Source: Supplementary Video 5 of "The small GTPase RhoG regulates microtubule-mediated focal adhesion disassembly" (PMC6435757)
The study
The authors stably silence the small GTPase RhoG with shRNA in SUM159 human breast cancer cells and compare them with control cells carrying a non-targeting shRNA, looking at focal adhesions, actin stress fibers, cell protrusions and microtubules.

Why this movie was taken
It is the control (CTRL, non-targeting shRNA) half of a pair on microtubule dynamics; the partner movie shows RhoG knockdown cells. Cells were transiently transfected with fluorescent EB3 (EB3-mRFP in the legend, mCherry-EB3 in the methods), which marks the growing plus ends of microtubules. Live confocal imaging, single panel, one channel shown in grey. The paper gives an interval of 2.5 to 3 s and a length of about 8.5 min, but the printed clock (min:sec) runs only from 00:00 to 04:54 over 170 frames, so the true timing is uncertain. Scale bar 5 µm.

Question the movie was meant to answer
In control cells, where do EB3-marked microtubule ends appear, in which direction and how fast do they move, and is this the same across the cell?

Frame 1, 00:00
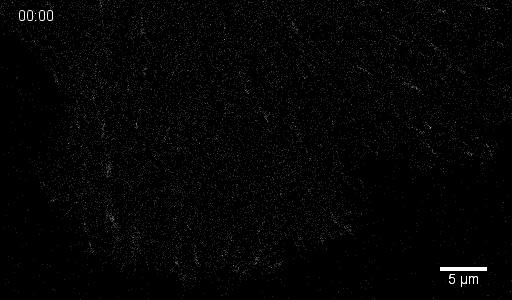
The microtubules of a SUM159 breast cancer cell with normal RhoG are caught in the act of growing, at the edge of the cell. Tubulin adds to each plus end, and EB3 binds the fresh, not yet fully hydrolysed lattice just behind the tip. It is known from other work that EB3 detaches as that lattice matures and is lost when growth stops, so each comet marks a growing end only; paused, shrinking and older microtubule stretches stay dark. In migrating cells most plus ends point outward from the centrosome or Golgi, and at the margin they can meet focal adhesions and either turn, pause or collapse. RhoG, which can activate Rac through ELMO-DOCK, might influence that meeting, and this control cell sets the baseline.

Here unbound EB3 fills the cytoplasm faintly and shows a broad, rounded lobe with a second margin beside it. Growing ends appear as sparse streaks about 1-2 µm long. Along the lobe's flank they lie in rough file parallel to the cell's side, near its front several sit close to the edge and roughly perpendicular to it, and in the neighbouring region they slant toward the margin. This suggests aligned, probably outward growth, but one frame cannot give direction or speed. The noisy signal probably hides weaker comets.

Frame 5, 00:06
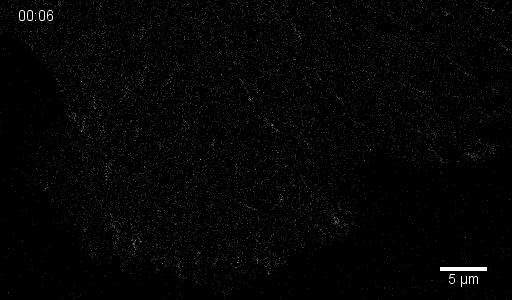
Most of the EB3-marked ends that can be seen are already growing outward. At the base of the lobe and in the neighbouring region, several slanted streaks each shift about 1-1.4 µm along their own axes toward the margin. By the printed clock that is roughly 0.15-0.2 µm/s, slower than many interphase comets in other cells, and slower still if the real interval was longer. Each shift is less than a streak's length in a noisy signal, but many ends shift the same way, which noise would not produce.

Nearer the margin the ends advance less. Along the flank, EB3 patches creep roughly 0.5-1 µm toward the front, while the streaks at the lobe's front and corner hardly move. Growth may be restrained at the edge, or ends there may be replaced by others; in HeLa cells, EB3-marked ends grow almost 2.5 times slower at the margin than centrally when KANK1 can bind talin at focal adhesions (PMC4995097). No adhesions are labelled here. In the neighbouring region, a bright streak keeps its EB3 and slides on toward the margin, so that end is still growing.

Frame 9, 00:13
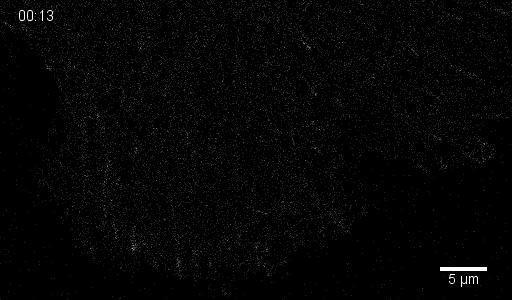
Outward growth is now clear for one microtubule deep at the base of the lobe. Its EB3 streak keeps its place in line and slides along its own axis toward the margin, gaining about 1-1.5 µm. That is close to 0.2 µm/s by the printed clock, or nearer 0.12 at the paper's interval, so this end keeps adding tubulin along a fairly straight path. It is not alone: an end near the flank and another in the neighbouring region each gain about 1 µm in the same seconds, also outward, so steady growth is shared by several microtubules.

At the lobe's front, EB3 stays at much the same sites in short streaks perpendicular to the edge. At one corner, the compact patch stretches into a slanted streak reaching slightly closer to the margin. Along the flank, the upper patch has moved forward and lengthened into a file, which fits ends growing along that side toward the front better than one patch fading and another appearing. The cell edge itself barely moves, so growth here is not accompanied by obvious protrusion.

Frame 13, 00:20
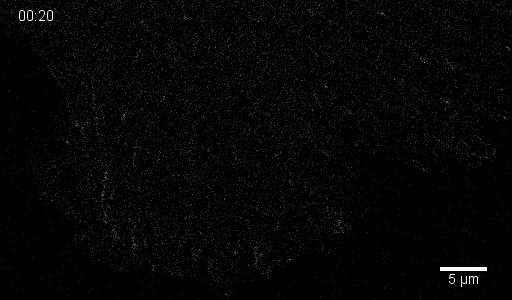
Interior and flank microtubules keep growing outward, while ends at the margin stay near a few sites. Along the flank, the leading EB3 patches of the broken file lie farther toward the front than at 00:13, advancing at roughly 0.1 µm/s by the clock. Individual frames dim and brighten, but the forward shift is shared along the file, so aligned microtubules are adding tubulin there.

In the neighbouring region, one slanted streak can be followed from the start and gains another 1.5 µm here, close to 0.2 µm/s by the clock; a second beside it advances more slowly. The deep end that was clearest at 00:13 loses its EB3 around 00:17-00:20, after a sustained run, so it paused, shrank or left focus.

The corner patch contracts to a compact spot and gets no closer to the edge, which weakens my idea of a final advance by one end. Its persistence suggests repeated arrivals or a slow end held there. At the front, one marginal streak weakens while another nearby strengthens, so occupancy turns over from site to site.

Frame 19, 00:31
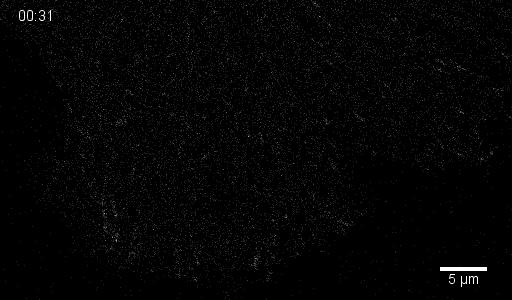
The flank's EB3 file now separates into at least two parallel tracks, which fits aligned microtubules whose ends grow side by side better than one continuous microtubule. The ends seen farther back at 00:20 have moved on, and by 00:31 EB3 is concentrated in two neighbouring streaks 1-2 µm nearer the front. Averaged over a few frames the shift is progressive, near 0.1 µm/s by the clock, so these are probably the same ends still adding tubulin.

At the front, one marginal site keeps its EB3 throughout and is strongest around 00:26-00:29, so an end is held there or ends keep arriving. The corner patch also persists, then becomes weaker and more diffuse by 00:31, as if fewer ends there were still growing.

In the neighbouring region, the end followed since the start gains almost 2 µm more, and another near the lower margin also advances about 1.7 µm. Both come to roughly 0.17 µm/s by the clock, or about 0.1-0.12 at the paper's interval, so outward growth there matches the lobe's interior.

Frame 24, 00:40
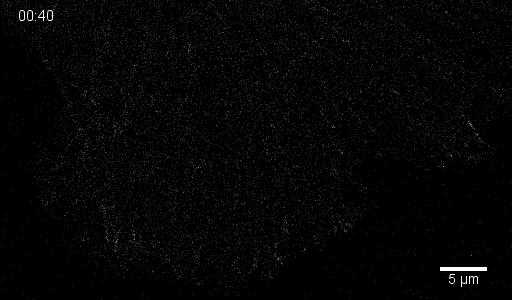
One microtubule in the neighbouring region grows steadily toward the pointed tip. Its EB3 streak, already visible by 00:31, slides along its own axis by about 1.5 µm by 00:40. That is close to 0.17 µm/s by the clock, or about 0.1-0.12 at the paper's interval. The streak looks long, about 3 µm, because a second, shorter streak stands just ahead on the same line; two ends in close file explain the length without faster growth.

Inside the lobe, growth is sustained too. An end deep in mid-lobe gains about 1.4 µm at a similar rate, and another near the flank continues outward more slowly. Along the flank, the paired tracks move on toward the front and slow as they come within a few micrometres of the edge.

At the lobe's front, the bright site stays occupied while another streak stands about 2 µm along the edge, more likely a different end than one that moved sideways. The corner keeps its EB3. Ends therefore behave differently by place: they advance inside the cell and crowd, barely moving, at the margin.

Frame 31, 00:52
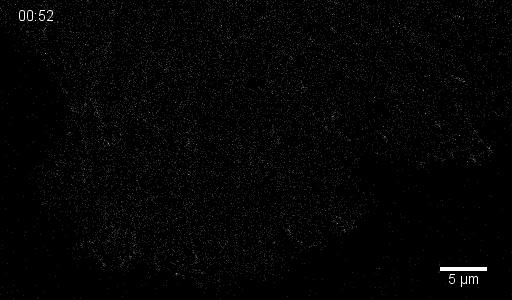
Microtubules in the neighbouring region now reach the pointed tip one behind another. The leading end of the pair seen at 00:40 arrives at the tip around 00:47-00:49, while the second follows roughly 2 µm behind on the same line and slows near the edge. What looks like one long streak standing in place is thus a lead end and a follower, which supports a shared path. A third end, on a line of its own, reaches the lower margin beside the tip at about 0.15 µm/s by the clock, so several microtubules converge on this corner of the cell.

In the lobe, a mid-lobe end gains about 2.5 µm, near 0.2 µm/s by the clock and one of the faster runs so far. A compact streak along the outer flank also moves steadily toward the front.

The paired sites near the front keep EB3 once neighbouring frames are considered together, so a one-frame loss at 00:48 is noise rather than arrest. Along the front, streaks brighten at slightly different places, probably different microtubules. The margin hardly moves, so ends gather beneath a nearly still edge.

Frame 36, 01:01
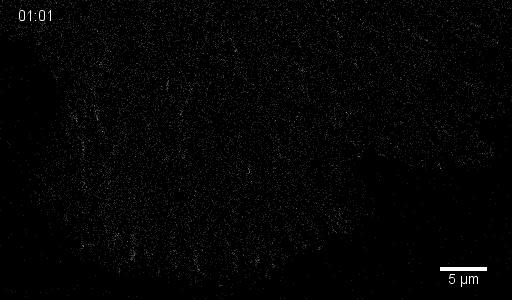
Deep in the lobe, one microtubule is in clear sustained growth. Its slanted EB3 streak advances from frame to frame along its axis toward the front, covering about 2 µm between 00:52 and 01:01. That is roughly 0.2 µm/s by the clock, or 0.12-0.15 at the paper's interval. It has company: an end nearer the neighbouring region gains about 1.5 µm and one between them about 1 µm over the same seconds, both outward. Far from the edge, nothing visibly blocks tubulin addition, and several microtubules extend at once.

A mid-lobe track shows two EB3 patches in file by 00:57. Both creep forward by 01:01, suggesting two ends growing along aligned microtubules, though each shift is small.

At the front, perpendicular streaks persist at nearly the same sites, so marginal ends still stall or are replaced. In the neighbouring region, a new end starts deeper inside and moves about 1 µm toward the lower margin, while EB3 lingers near the pointed tip where earlier ends arrived. Fresh growth and lingering ends therefore coexist along neighbouring lines.

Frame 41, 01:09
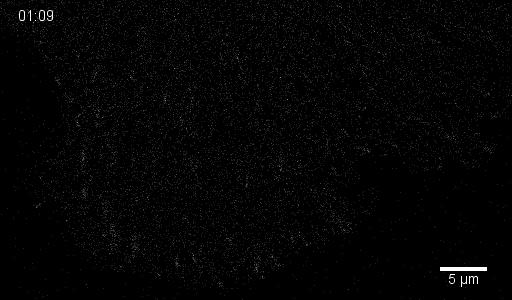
The microtubule growing deep in the lobe keeps extending, perhaps a little more slowly. Its EB3 streak gains just over 1 µm by 01:09, about 0.13 µm/s by the clock and nearer 0.08-0.09 at the paper's interval. The streak is weak in single frames but continuous when neighbouring frames are combined, so it is best read as one end still adding tubulin, and the change in rate over so short a time is too small to call a pause. The end nearer the neighbouring region also advances about 1 µm.

In mid-lobe, the clearer patch goes on creeping forward, at less than 0.1 µm/s by the clock, so microtubules a few micrometres apart grow at different rates.

On the flank, EB3 gathers at two sites about 4 µm apart on one line, and both move toward the front by roughly 1 µm. Too far apart for one comet, they are two ends growing along the same route.

At the front, several perpendicular streaks stand along the edge and move less than 1 µm, as held ends or successive arrivals would.

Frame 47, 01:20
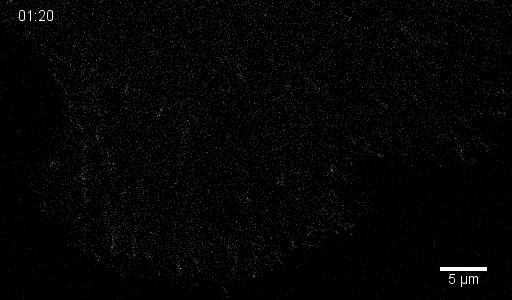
Several interior microtubules grow toward the front together. The deep end followed since 00:52 gains about 2 µm, and the one nearer the neighbouring region almost as much, close to 0.18-0.19 µm/s by the clock or 0.11-0.13 at the paper's interval. Their streaks can be traced through the whole interval on straight lines, so the faster rate is not exceptional here. In mid-lobe, another end creeps only about 1.2 µm, so neighbouring microtubules keep different speeds; differences in the lattice, bound regulators or local obstacles could all do this.

Elsewhere in mid-lobe, EB3 stands at two points nearly 3 µm apart on one line, too far for one end to jump between frames; these are probably separate ends on aligned microtubules.

At the front near the flank, a side-by-side pair of perpendicular streaks largely holds its place, and the corner stays occupied. Where the lobe meets the neighbouring region, a streak brightens by 01:15 and remains at 01:20, an end that grows toward the corner, while another advances nearly 2 µm along the notch margin, so not every end near an edge is stalled.

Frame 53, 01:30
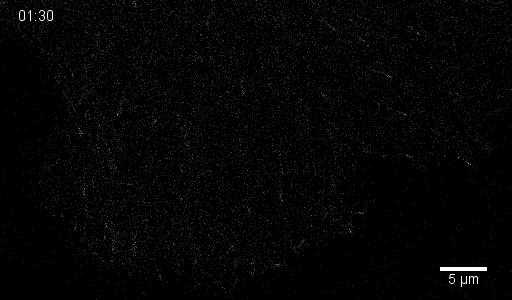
One interior microtubule near the flank keeps growing toward the front without visible arrest. Its slanted EB3 streak advances about 2 µm along its axis by 01:30. That is roughly 0.18 µm/s by the clock, or 0.11-0.13 at the paper's interval. The deep mid-lobe end moves on by about 1.6 µm and the one nearer the neighbouring region by about 1.4 µm. Each flickers from frame to frame, but both stay on the lines they have followed for more than 30 s, so single long-lived ends are more likely than close followers.

In the neighbouring region, several slanted streaks become distinct by 01:27-01:30. At least one can be followed for almost 2 µm toward the margin, so these are aligned ends growing outward. One near the lower edge advances less than 1 µm and stays right at it, as ends at the lobe's front do.

At the lobe's front, the near-flank pair is occupied again, and the corner nearest the neighbouring region retains EB3. Repeated arrivals or held ends remain the likeliest explanation, as the margin there barely moves.

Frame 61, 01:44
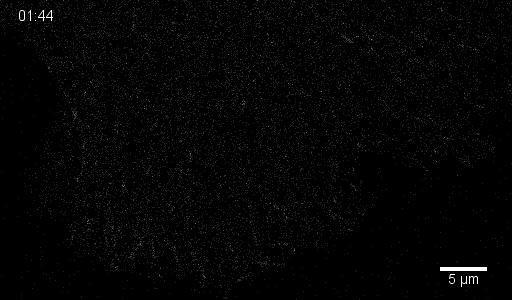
Microtubule ends gather more densely along the lobe's front for a few seconds: around 01:39-01:44 several short EB3 streaks, spaced a few micrometres apart, fan out behind the near-flank part of the edge. Most face the margin and a few are slanted, so probably several microtubules are growing into this zone together.

In mid-lobe, the long-lived deep end advances about 1.5 µm, more slowly than before. The one nearer the neighbouring region covers over 1 µm, then its line carries two EB3 streaks that draw apart after about 01:39, one ahead of the other. A second end growing at a different rate on an aligned microtubule would do this.

In the neighbouring region, slanted streaks line up over several micrometres at 01:32. Two of these ends can be followed for about 2 µm each, at 0.15-0.16 µm/s by the clock, so this is sustained growth by several aligned ends rather than a brief flash. Beside the pointed tip, the side margin has drawn in by about 1-1.5 µm, while the lobe's front stays almost in place.

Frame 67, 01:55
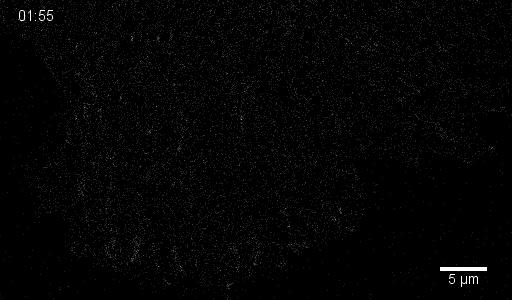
Along the lobe's front, the microtubule ends stay and settle rather than disperse widely. From 01:46 to 01:55, EB3 keeps occupying much the same perpendicular sites behind the near-flank edge, with two streaks about 2.3 µm apart dominating there and others farther along. They brighten and dim with little net advance. One streak near the middle of the front is an end that has come in from the interior over the past minute and now slows within a micrometre or two of the edge, so at least some marginal EB3 belongs to arriving ends that are then restrained.

In mid-lobe, the long-lived deep end extends about 2 µm, roughly 0.2 µm/s by the clock, while an end closer to the flank creeps less than 1 µm. Slow and fast growth therefore coexist far from the margin.

In the neighbouring region, one deep end gains about 2 µm on its way outward, again near 0.2 µm/s. A site at that margin holds EB3 almost motionless from 01:49 to 01:55, so persistent marginal occupancy is not confined to the lobe.

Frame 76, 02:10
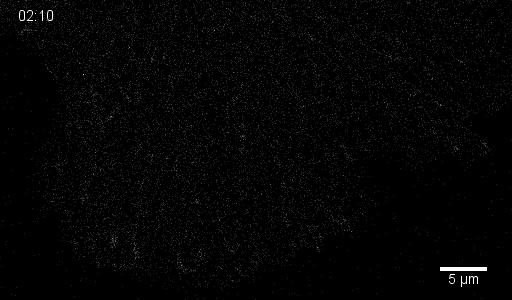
One slow mid-lobe microtubule speeds up while another slows. The end that had been creeping at about 0.05 µm/s by the clock advances about 2.3 µm toward the front by 02:09, near 0.15 µm/s. Its EB3 track is continuous, so the simplest reading is one microtubule whose tubulin addition quickened, though a follower on the same line cannot be ruled out. The long-lived deep end does the opposite, gaining only about 0.9 µm. Both are far from the edge, so something other than the margin sets these rates: a change in bound regulators, or a local obstacle, might do it.

In the neighbouring region, a deep end advances about 2 µm toward the margin, roughly 0.13 µm/s. A second end on the line to the pointed tip also moves outward. The margin there remains occupied, as expected if several ends reach it or are held there.

Along the lobe's front, the two near-flank sites and the corner flicker without net advance, so marginal occupancy outlasts the flicker of individual streaks.

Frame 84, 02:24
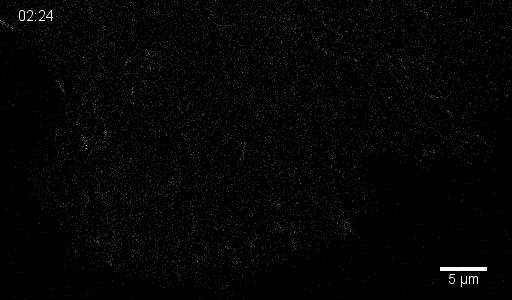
Along the flank, several microtubules are extending at once. The brightest EB3 streak, which gathers from about 02:14-02:19, moves at least 1 µm toward the front by 02:24, about 0.1 µm/s by the clock, and a fainter one beside it also advances. They differ more in brightness than in behaviour: the brighter may be two ends side by side.

Farther back, a streak right against the concave cell side slides about 2 µm along it, close to 0.16 µm/s, following the curve of the margin. Here the edge guides growth rather than stopping it. Around the bend, another streak runs along the edge away from the lobe, gaining about 1 µm, so growth is not all directed toward this front.

In mid-lobe, one end moves about 1.5 µm while the long-lived deep end still creeps. At the front, short perpendicular streaks flicker near the flank and the corner stays occupied, with no clear lasting loss of ends. The side margin beside the pointed tip continues to draw in, now by 2-2.5 µm since the start.

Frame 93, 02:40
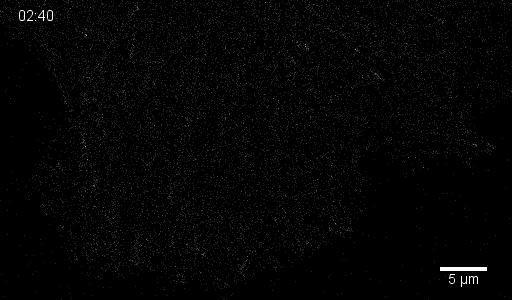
A microtubule is growing into the pointed tip of the neighbouring region. Its EB3 streak can be followed continuously along one slanted line and gains almost 3 µm between 02:24 and 02:40, about 0.17 µm/s by the clock or 0.1-0.12 at the paper's interval. The steady advance favours a single end over a relay of different ends. EB3 is also present right at the tip, ahead of it, where earlier ends are held or still arriving.

The bright flank end grows on as well, about 2.3 µm toward the front, and the streak that follows the concave side continues along it for 1.5-2 µm. Neither has stopped; both simply dim in some frames. In the upper neighbouring region, one end runs at an angle to the rest, so not all growth follows the common direction.

At the lobe's front, the near-flank sites dip around 02:26-02:28 and then fill again, a short gap between visits, and the corner brightens and dims in place. The cell's outline is changing: the near-flank front has edged out by up to about 1 µm, and the side margin beside the tip has withdrawn about 2.5-3 µm.

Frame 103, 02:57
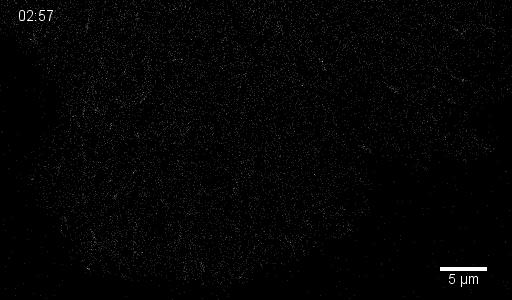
Deep between the lobe and the neighbouring region, one microtubule grows steadily outward. Its slanted EB3 streak slides about 2 µm along its axis by 02:57, roughly 0.2 µm/s by the clock, or 0.12-0.14 at the paper's interval. In mid-lobe, the end that had been creeping since about 01:55 picks up again and covers 3-4 µm in this interval at a similar rate, its track unbroken through the slow stretch. This suggests a microtubule that slowed far from the margin and then resumed rather than collapsing.

The end that entered the pointed tip reaches its margin, where EB3 then stays in a short slanted streak. The tip does not extend, so arriving ends are not pushing it visibly forward. Nearer the neighbouring region's centre, another streak moves about 2 µm in 17 s, slow but continuous.

In the lobe, the corner is strongly occupied at 02:44-02:45 and remains marked. At the near-flank front, EB3 collects beside the flank, where the edge has now advanced just over 1 µm. The side margin beside the tip has withdrawn about 3.5 µm in all, so retraction is clear there.

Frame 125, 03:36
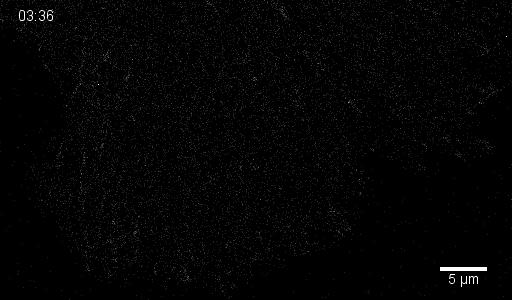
Microtubules keep growing outward along the same paths, several of them for tens of seconds without a break. One end between the lobe and the neighbouring region gains about 5-6 µm, and one near the flank a similar distance, both close to 0.15 µm/s by the clock. Another covers almost 5 µm to the neighbouring region's lower margin by 03:27, then scarcely moves, so growth slows abruptly where it meets the edge.

EB3 also forms a faint, broken slanted file over several micrometres in the neighbouring region at 03:24-03:29, and a long, thin line on the flank at 03:29-03:36. Several ends on aligned microtubules would give such files; weak EB3 along older lattice is another possibility. Along the concave side, an end follows the margin at about 0.1 µm/s.

The cell's shape has changed. The side margin beside the pointed tip has drawn inward by 3-4 µm since the start, and EB3 streaks now run along its new edge. The near-flank front has pushed out about 1.5 µm, while the rest of the lobe's front stays close to its original place. Retraction and slow protrusion thus proceed together, though nothing here shows that microtubules drive either.

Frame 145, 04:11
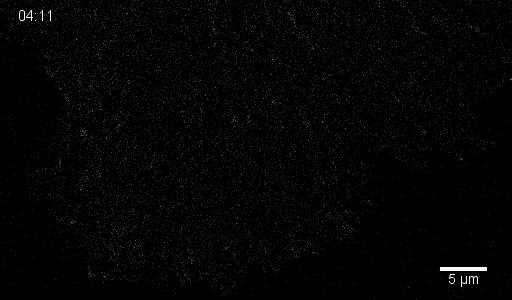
Microtubules in the neighbouring region again grow along aligned paths toward its lower margin. One end there gains almost 4 µm between 03:48 and 04:11, about 0.17 µm/s by the clock, and another in its upper part covers nearly 5 µm at about 0.13 µm/s. The slanted file at 03:53 includes such advancing ends in line, so it is growth in progress rather than a flash of signal.

Along the newly retracted side margin, an EB3 streak present since about 03:30 slides slowly along the edge, near 0.08 µm/s, and lasts most of the interval. Along the concave side, the end followed since about 03:00 keeps hugging the margin until about 04:02. Where the edge runs parallel to growth, microtubules follow it; where they meet it head-on, they slow.

At the lobe's front, the near-flank end of the edge and the opposite corner stay occupied, though single frames at 04:11 look sparse. Total EB3 signal has fallen only about 10%, so bleaching alone is unlikely to explain that. The near-flank front has now advanced about 2 µm, and the side margin remains 3-4 µm inside its starting position.

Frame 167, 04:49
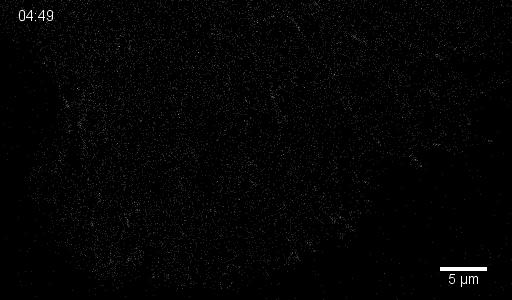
A microtubule between the lobe and the neighbouring region completes one of the longest runs of the movie so far. Its EB3 streak gains about 7 µm from 04:11 to 04:49 at roughly 0.16-0.19 µm/s by the clock, about 0.1-0.13 at the paper's interval, and comes up to the margin of the notch. Others follow on nearly the same line, which is why EB3 forms a slanted file many micrometres long at 04:37 and afterward: several ends in line, not one long comet. A separate end also approaches the neighbouring region's lower margin, where a short EB3 streak stands by 04:49.

On the flank, EB3 reoccupies its usual line, strong near the concave side at 04:37. This fits successive ends using aligned microtubules.

At the lobe's front, two streaks near the flank are clear at 04:23 and the opposite corner stays faintly occupied. The near-flank edge holds the roughly 2 µm advance it has made since the start, while the middle of the front lies close to its original place. Growth is still vigorous inside the cell, so the sparse look at 04:11 was noise or a brief lull.

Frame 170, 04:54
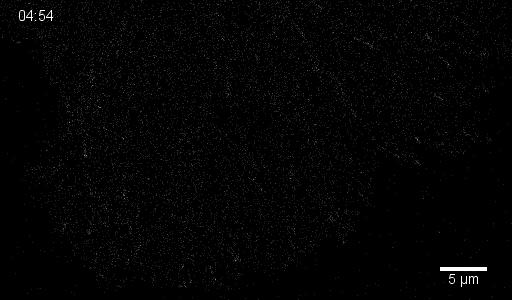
The microtubules end the recording much as they began it, with ends advancing in the interior and slowed, held or replaced near the margin. Deep in the neighbouring region, slanted EB3 streaks lie up to 1 µm farther along their axes by 04:54; one has grown nearly 6 µm since about 04:20, at 0.16 µm/s by the clock. The streak at that region's lower margin shifts less than 0.5 µm, while a slanted file stands behind it, as expected if followers approach along a shared line.

On the flank, EB3 stays on its usual line. Short streaks at the lobe's front and corner remain faint and close to the edge.

Across the movie, this control cell combines aligned, overwhelmingly outward growth with slowing at the edge, typically from about 0.15 to about 0.04 µm/s by the clock. The outline was not static: the near-flank front advanced about 2 µm and the side margin by the pointed tip withdrew 3-4 µm. Focal-adhesion capture could explain the slowing, but only adhesion labelling could test that; any RhoG effect needs the knockdown movie.

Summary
Microtubules grow by adding tubulin at their plus ends, and EB3 marks a tip only while it grows. In this control cell, EB3-marked ends grew outward along aligned, fan-like paths throughout. In the lobe's interior and the neighbouring region, many could be followed for tens of seconds, several over 7-20 µm; one deep in the lobe ran from about 00:43 past 02:57, slowing far from the edge (01:55-02:35) and then resuming. Near the margin, ends slowed sharply: some came in from the interior and then barely moved (01:30-01:55 at the front, 02:57-03:36 at the neighbouring margin), and the lobe corner stayed occupied throughout, though less strongly later. Some ends instead followed the concave side (02:17-03:10, 02:59-04:02). Files many micrometres long (03:24-03:36, 04:37 onward) were mostly several ends in line. The outline changed slowly: the near-flank front advanced about 2 µm, mostly after 02:24, while the side margin beside the pointed tip withdrew 3-4 µm, mostly between 01:30 and 02:57.

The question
Largely answered for this one cell. EB3-marked ends appear in the interior, along the flank, at the lobe's front and in the neighbouring region. About 90% of the ends that clearly moved went outward; the rest mainly ran along edges or at an angle. Well-followed interior ends grew at about 0.07-0.19 µm/s by the clock, typically near 0.15, or about 0.09-0.1 at the paper's interval. Within a few micrometres of the margin, ends crept at about 0.02-0.07, typically near 0.04, so growth is not the same across the cell. A similar slowing, almost 2.5-fold, was reported at the margin of HeLa cells (PMC4995097). Noise, the timing conflict and one control cell limit absolute speeds, and the movie cannot fully separate held ends from replacements or reveal RhoG's effect.

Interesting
1. Ends slow about three- to fourfold as they reach the edge, and EB3 then lingers in short streaks perpendicular to it. Focal adhesions could do this through talin, KANK1 and cortical stabilising complexes. The slowing is well supported; the mechanism is a guess. Imaging EB3 with paxillin, then blocking KANK1-talin binding, would test it.

2. Successive ends follow the same lines on the flank and in the neighbouring region, sometimes several in file (00:40-00:52, 04:37). Bundled microtubules, perhaps aligned with actin, could guide them. I am confident in shared paths, less in bundling. Co-imaging tubulin and actin, then perturbing stress fibres, would help.

3. Some ends change speed far from the edge: one slowed at 01:55-02:35 and resumed, another quickened after 01:55. Local regulators or obstacles could restrain growth there. Confidence is moderate, since the tracks are continuous but followers could share a line. Faster imaging of EB3 with labelled tubulin would settle it.

4. The cell protrudes slowly at one place while retracting at another only about 40 µm away, with ends arriving in both. Microtubule arrival alone therefore does not predict protrusion. The movements are clear; their cause is not reported here.

